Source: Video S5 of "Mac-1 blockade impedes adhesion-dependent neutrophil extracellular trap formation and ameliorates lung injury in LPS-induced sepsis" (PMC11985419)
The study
The authors place human blood neutrophils on endothelial cells or on glass coated with the adhesion protein ICAM-1, add different stimuli, and test how adhesion molecules bear on the release of neutrophil extracellular traps (NETs, extracellular DNA with attached proteins).

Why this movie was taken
It is one of a set of live recordings with different stimuli, with or without an antibody. Here neutrophils were pretreated with CBRM1/5, an antibody that blocks the integrin Mac-1 (CD11b/CD18), and then given PMA, a protein kinase C agonist, for 4 h at 37°C. Single panel, fluorescence over what appears to be a bright-field image. Blue: Hoechst 33342, nuclei. Green: Sytox green, a DNA dye that does not cross intact membranes, used to label extracellular DNA. The companion movies without antibody were taken every 5 min; the interval here is not stated, and no clock is printed. Scale bar 50 µm. The file was matched by its number; no label in the frames names the treatment.

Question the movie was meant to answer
What happens to the nuclei and the extracellular DNA signal of PMA-treated neutrophils when Mac-1 is blocked?

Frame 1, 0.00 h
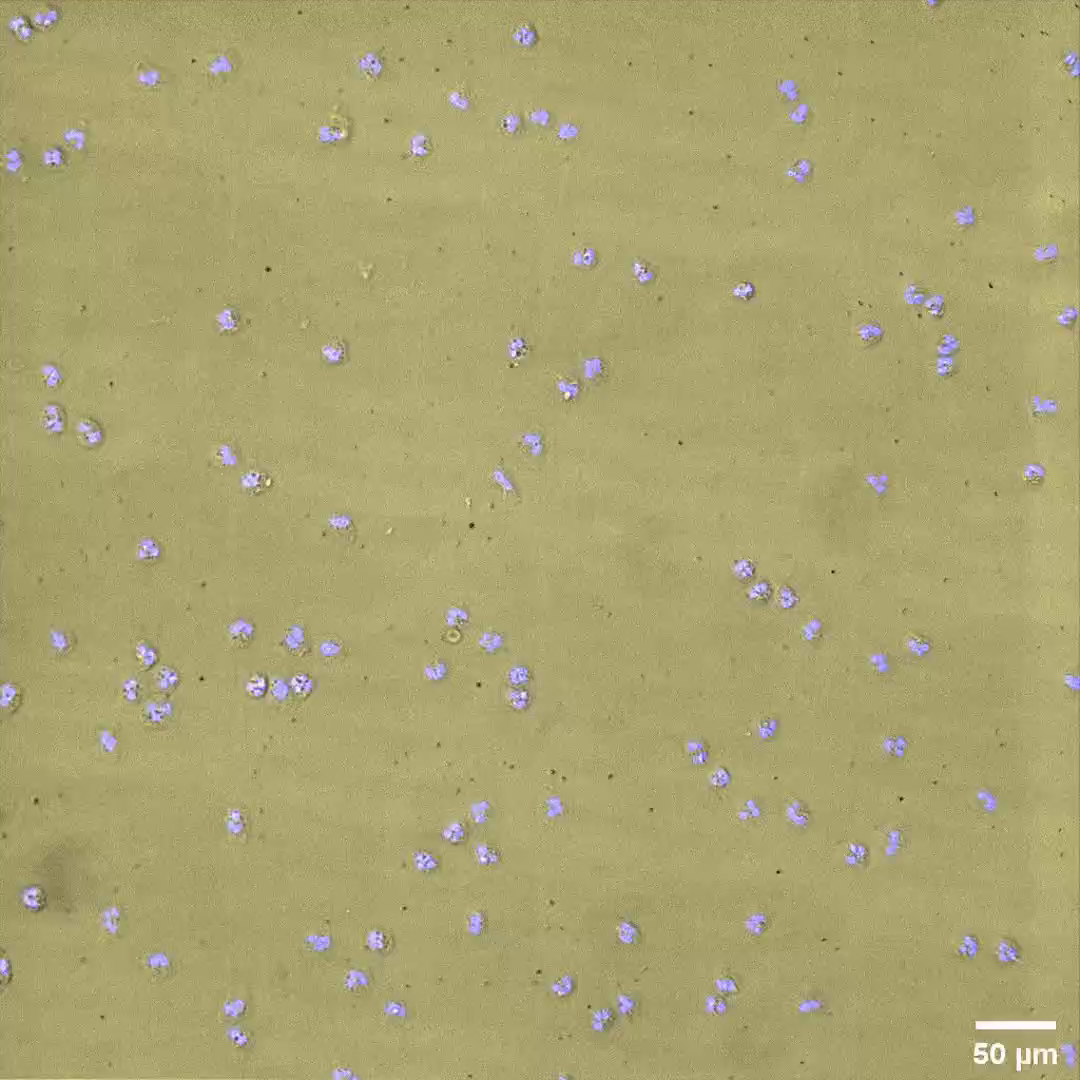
These human neutrophils are intact and still at the start of their response: Hoechst marks compact, lobed nuclei, and no cell shows a distinct Sytox signal, so their membranes still exclude the dye and no extracellular DNA is evident, though the tinted background could mask a faint haze. The cells lie singly or in small groups, mostly rounded, with a few nuclei elongated, perhaps in cells that are spreading or crawling. No larger endothelial nuclei lie beneath them, so the surface is probably ICAM-1-coated glass.

Neutrophils grip ICAM-1 through two β2 integrins, LFA-1 and Mac-1, which also signal into the cell. From other work, CBRM1/5 recognises the activated form of Mac-1, so LFA-1 should remain available for adhesion. PMA bypasses surface receptors and activates protein kinase C directly, which drives NADPH oxidase to make reactive oxygen species. Granule proteases and myeloperoxidase then help loosen the chromatin; the nucleus loses its lobes and swells, and its envelope and finally the plasma membrane break, releasing DNA.

The experiment asks whether so strong an internal stimulus still needs Mac-1. Lobe loss would report early chromatin change; Sytox would report membrane failure, and only spread-out DNA beyond the cell would point to a NET rather than simple death.

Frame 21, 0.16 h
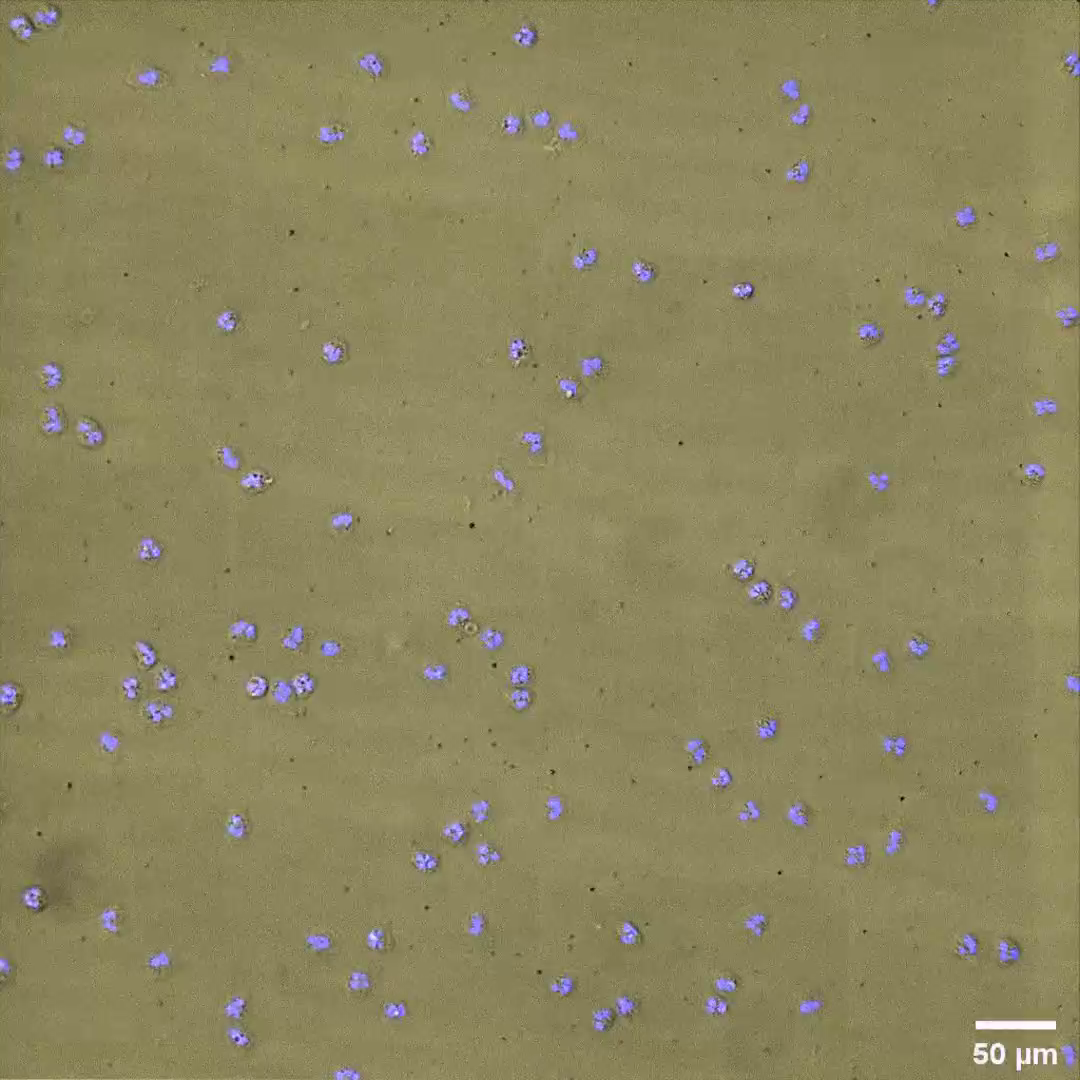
These neutrophils are still in the lag before any NET release: about ten minutes in, their nuclei remain compact and lobed, and no distinct Sytox signal appears in or around any cell. The even dimming of the whole field is probably an imaging effect, not a change in extracellular DNA.

The cells are holding their ground. Loose particles drift past while nearly every neutrophil stays within about a cell width of where it began, so blocking Mac-1 has not detached them; LFA-1 may be providing the grip, though other contacts could too. The lobes shift and rotate within several cells, probably as the cytoskeleton pulls on a flexible nucleus. The elongated nucleus near the centre changes shape but barely travels, which weakens the earlier suggestion of crawling.

In other work, PMA triggers the oxidative burst within minutes, whereas chromatin takes an hour or more to decondense. This quiet phase therefore cannot yet show whether Mac-1 blockade protects the cells.

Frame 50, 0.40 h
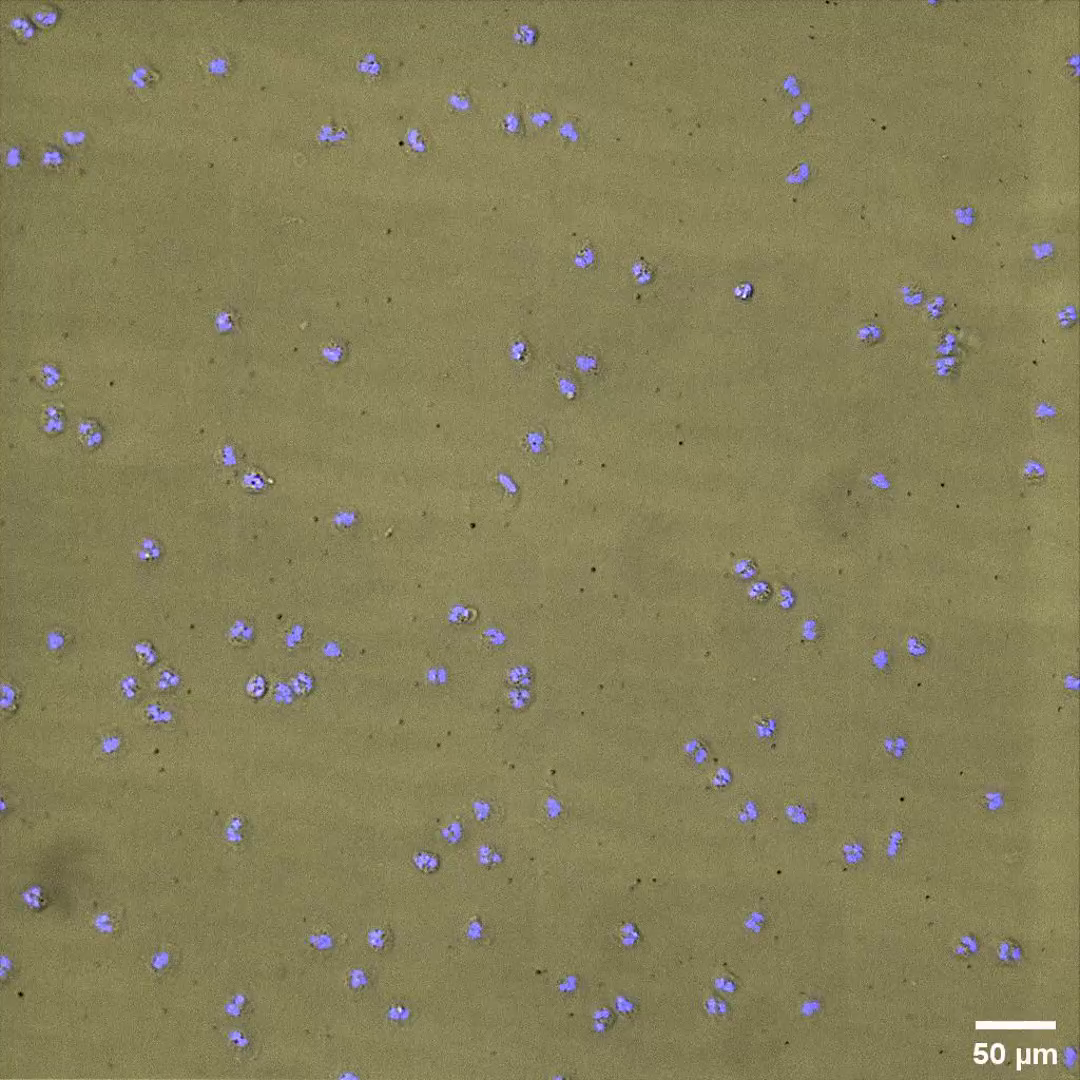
The neutrophils are still in the lag phase at about 24 minutes: their chromatin stays condensed in separate lobes, and no cell gains a lasting Sytox signal, so their membranes appear intact and no NETs are evident.

The cells remain mechanically active even so. Lobes regroup within nearly stationary cells: one nucleus near the centre resolves into two side-by-side lobes, another in the lower left curls into a crescent and then gathers up again, and the elongated central nucleus straightens into a short rod. These changes go both ways and bring no lasting swelling, so they probably reflect cytoskeletal forces on a pliable nucleus, not the start of decondensation.

Adhesion also persists, with most cells shifting only a few micrometres. PMA signalling may already be under way, but these dyes do not report kinase activity or oxidants, so the effect of Mac-1 blockade remains untested.

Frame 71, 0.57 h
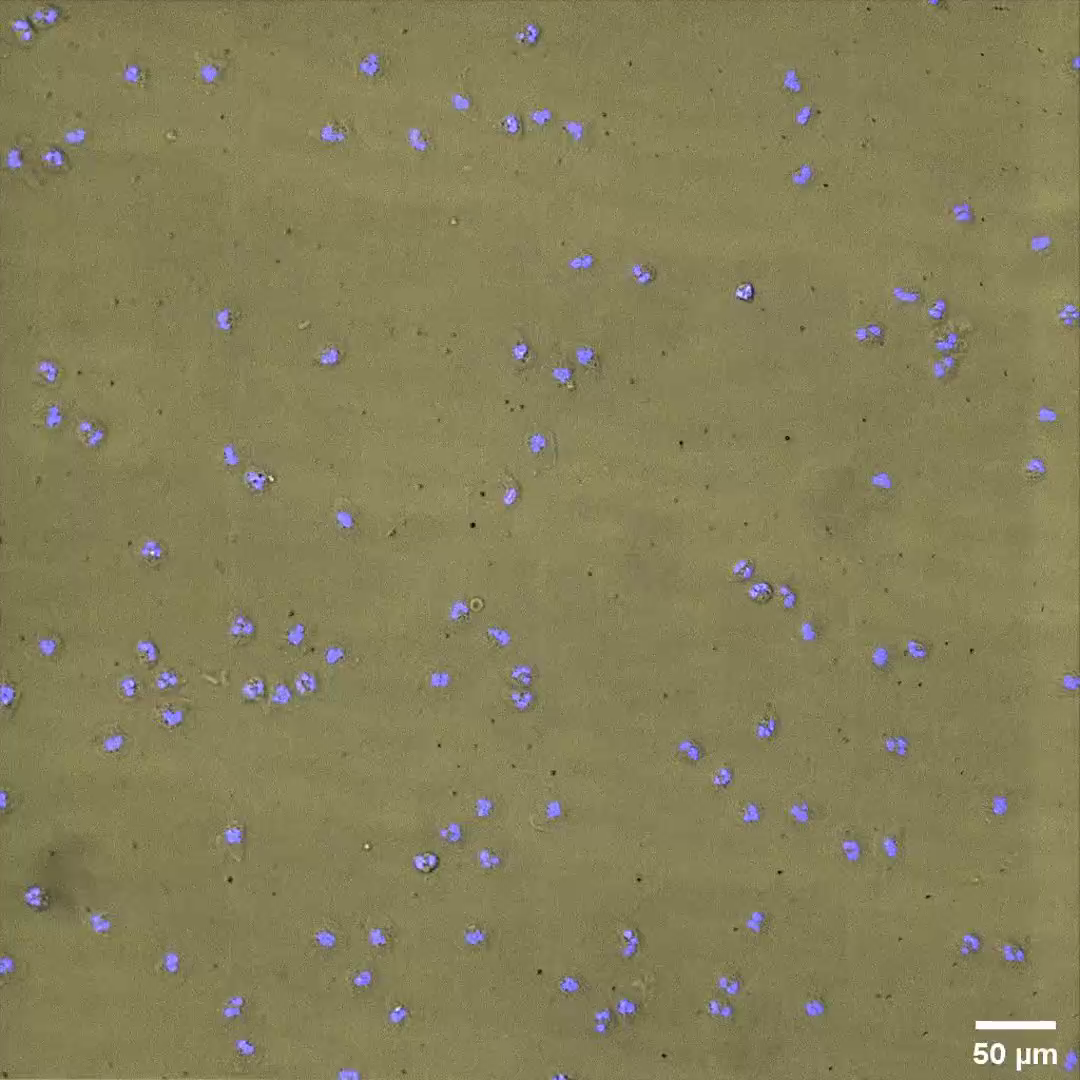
At about 34 minutes the neutrophils are still in the lag before any NET release, but some appear to be flattening onto the surface. In the lower-left group, one cell loses its sharp, refractile rim, and a nearby cell shows a thin, wide margin around its nucleus. Two cells elsewhere keep crisp rims, so a focus change alone is an unlikely explanation. PMA is known to promote actin-driven spreading, so protein kinase C is probably acting on the cytoskeleton here. If so, CBRM1/5 has not prevented spreading, and LFA-1 or residual Mac-1 may support it.

The cells remain anchored, most shifting less than a cell width. The elongated central nucleus shortens and curves within a faintly visible cell body, and other nuclei stretch or regroup. A few look less clearly lobed, but they stay small and dense, as expected of packing or rotation more than decondensation. No lasting Sytox signal appears, so membrane failure and NET release remain unseen.

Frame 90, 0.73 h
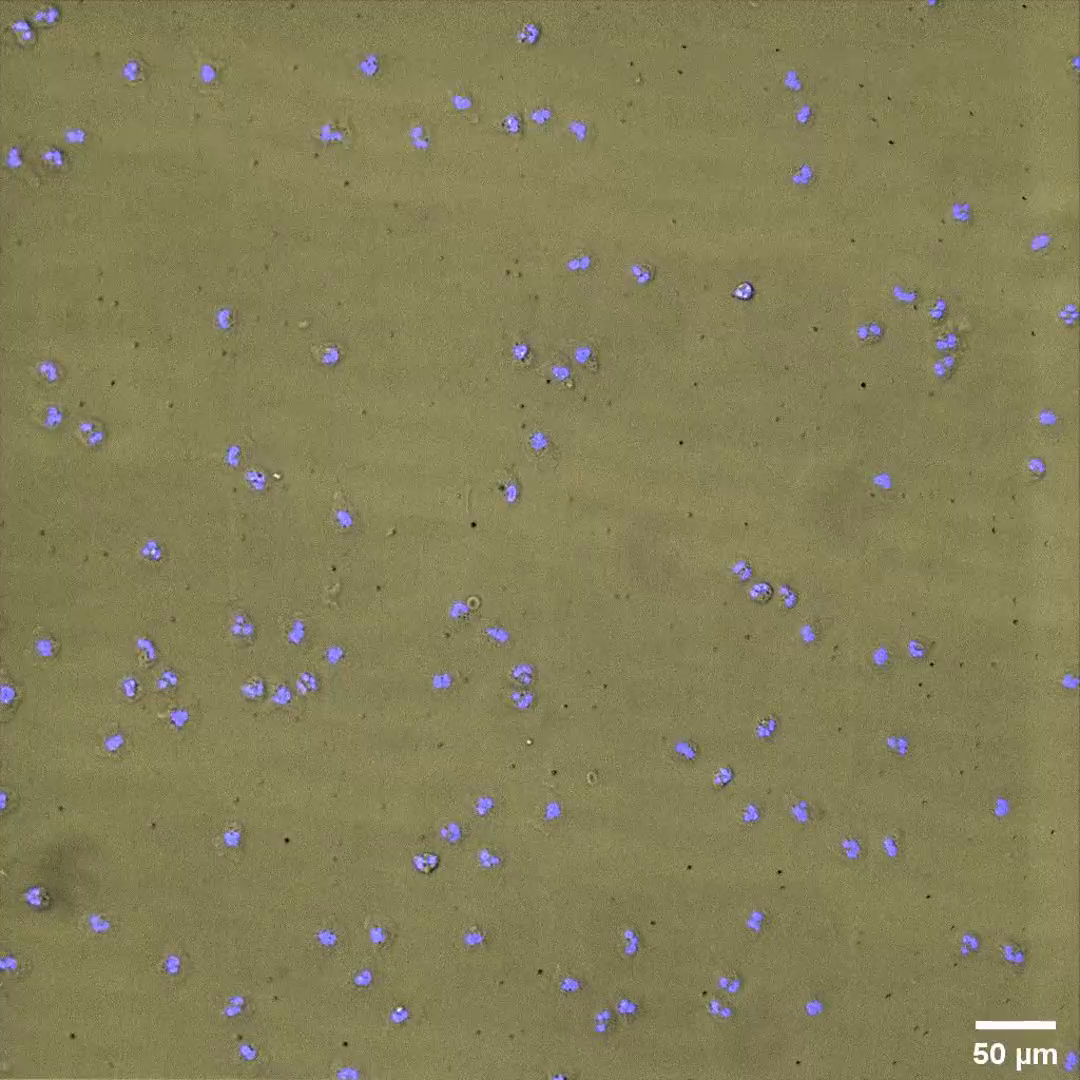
The neutrophils remain in the pre-NET lag at about 44 minutes, but more of them appear to be spreading. Thin, granular margins become easier to see around several nuclei, including an isolated cell at the left and one above the lower-left group, while a few cells keep crisp, refractile rims. This supports the earlier reading of PMA-driven flattening, although the uneven response suggests that cells differ in activation or adhesion.

One neutrophil is creeping rather than only spreading. In the lower-left group, the flattened cell with the wide margin carries its nucleus about 4 µm in one recorded step of about five minutes, continuing a slow crawl in the same direction, while the typical nucleus shifts little more than half a micrometre. Beside it, a nucleus already bent into a crescent stays pressed to the edge of its cell, next to granular cytoplasm. Cytoskeletal remodelling probably drives both, since chromatin stays compact and mostly lobed.

No lasting Sytox signal appears, so membranes seem intact. Spreading and even some crawling despite CBRM1/5 hint that LFA-1 or other contacts suffice, but this does not yet test protection from NETs.

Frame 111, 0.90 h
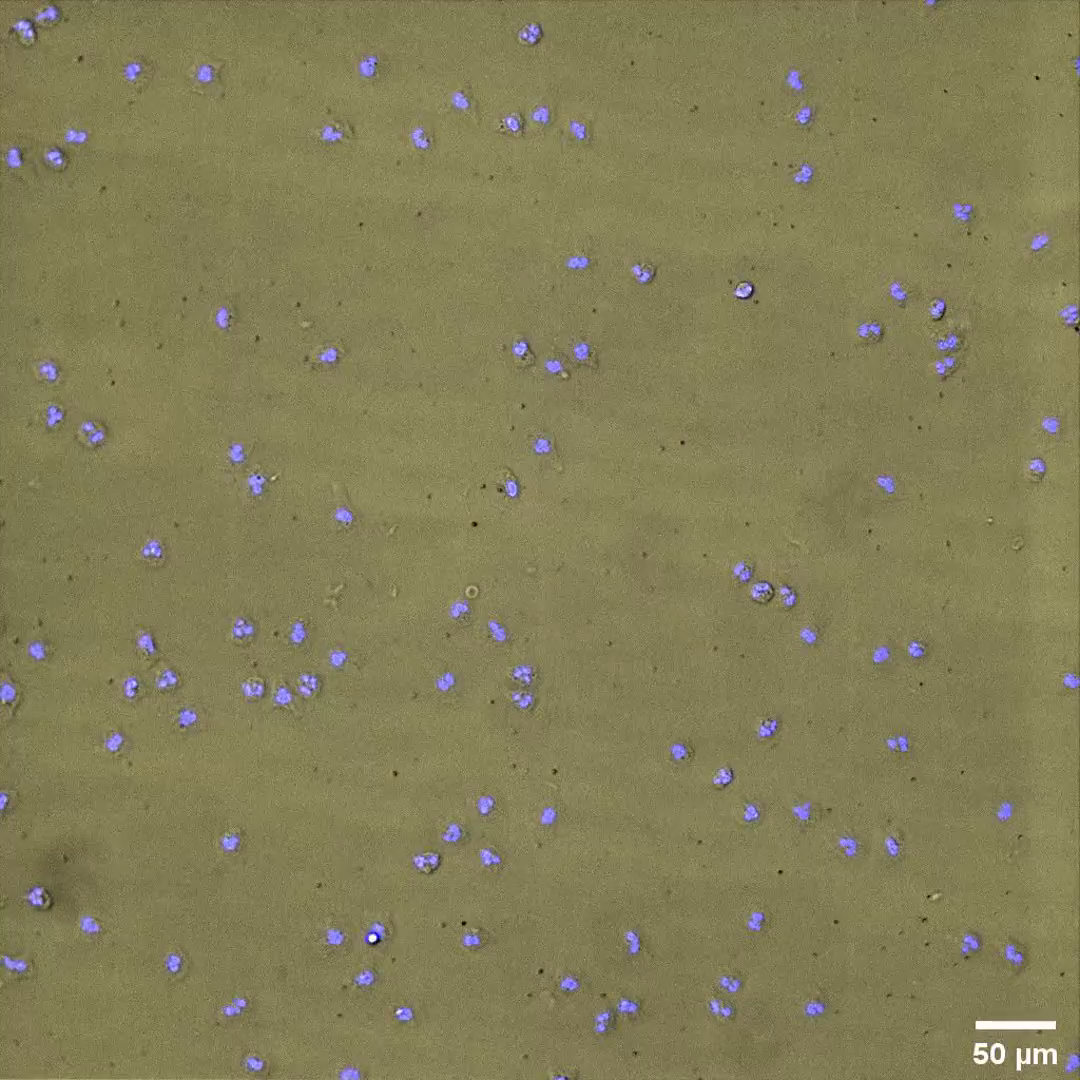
The neutrophils remain in the pre-NET lag at about 54 minutes, still adherent while their chromatin stays condensed, and they are becoming less mobile. The typical nucleus now shifts only about 0.4-0.6 µm per recorded step, and the creeping cell in the lower-left group slows to 1-2 µm per step. The crescent nucleus there gathers back into a compact form, while in a crisp-rimmed cell of the lower centre a gap opens between two lobes. Such small, opposing changes fit cytoskeletal forces on pliable nuclei better than decondensation, which should bring lasting swelling and lobe loss.

Spreading is uneven and perhaps reversible. One cell in the right-hand cluster shows a crisp, refractile rim, as if rounding up, while a cell below the centre loses much of its rim.

The intense spot beside one lower neutrophil is probably a floating refractile particle: it appears abruptly, with a dark ring, and does not spread like extracellular DNA. No clear Sytox signal indicates membrane failure, so protection from NET release remains untested.

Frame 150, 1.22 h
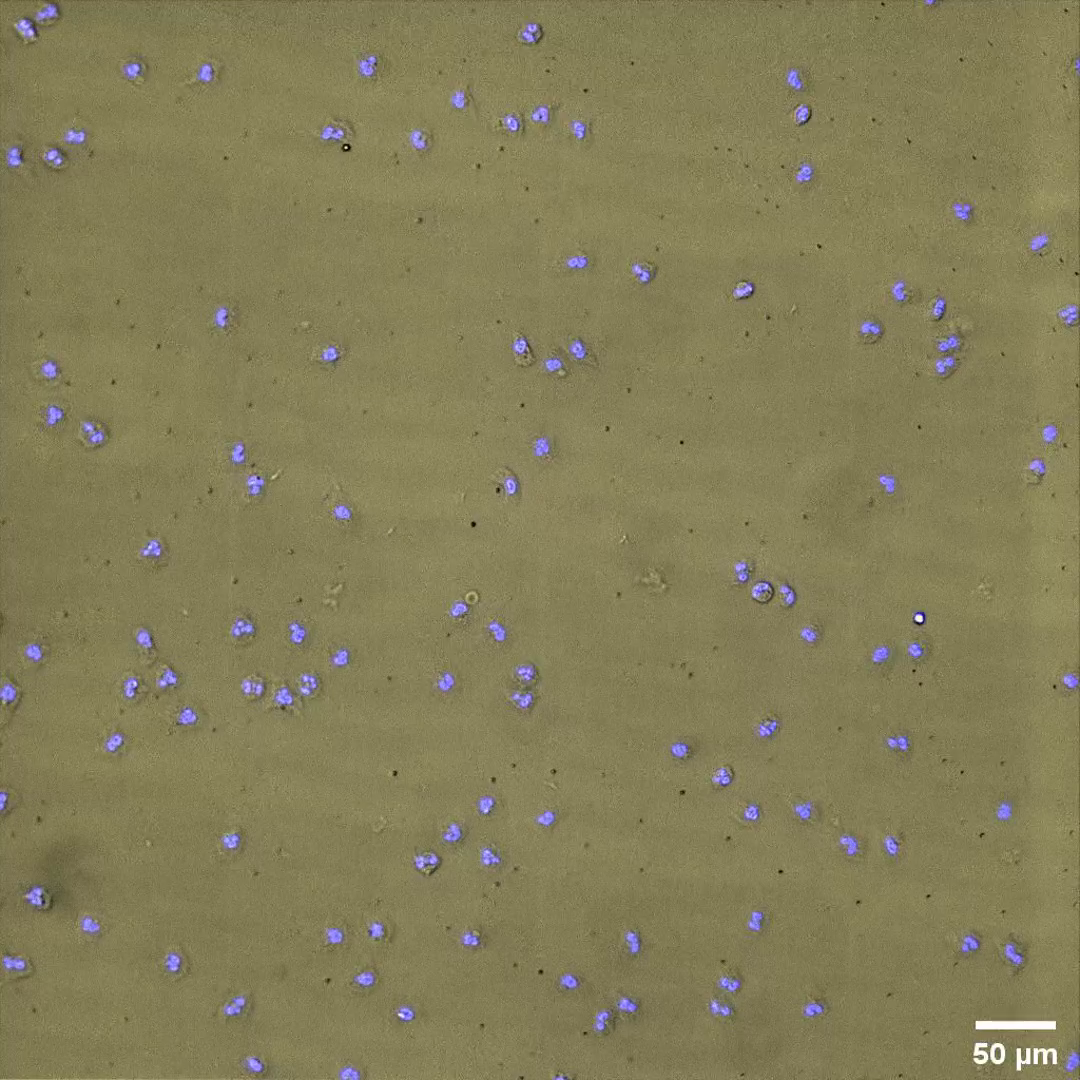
The neutrophils are still in the pre-NET lag at about 73 minutes: nuclei remain small and mostly lobed, and no Sytox signal spreads from any cell. One nucleus near the lower edge keeps a pale spot, but it does not grow, so it is weak evidence of membrane leakage.

The cells are also going still. A typical nucleus now shifts only about 0.3 µm per recorded step, compared with about 1 µm at 20-30 minutes, and the cell that had been creeping in the lower-left group has stopped. This may mean that the actin machinery is winding down; in other work, actin stops rearranging by about 30 minutes after the activators and later degenerates (PMC10418979). A few changes continue: the separated lobes of the crisp-rimmed lower-central cell draw slightly closer, and an upper-right neutrophil gains a sharp oval rim, probably by rounding up or loosening its contacts. Others keep broad, granular margins, so adhesion persists despite CBRM1/5.

The intense spot leaves its neighbouring neutrophil and reappears elsewhere, while that cell's nucleus stays compact, which supports a drifting particle over released DNA.

In other work, PMA-treated human neutrophils began to decondense at about one hour and ruptured at about two (PMC6138659), so this quiet state could reflect normal delay as easily as protection.

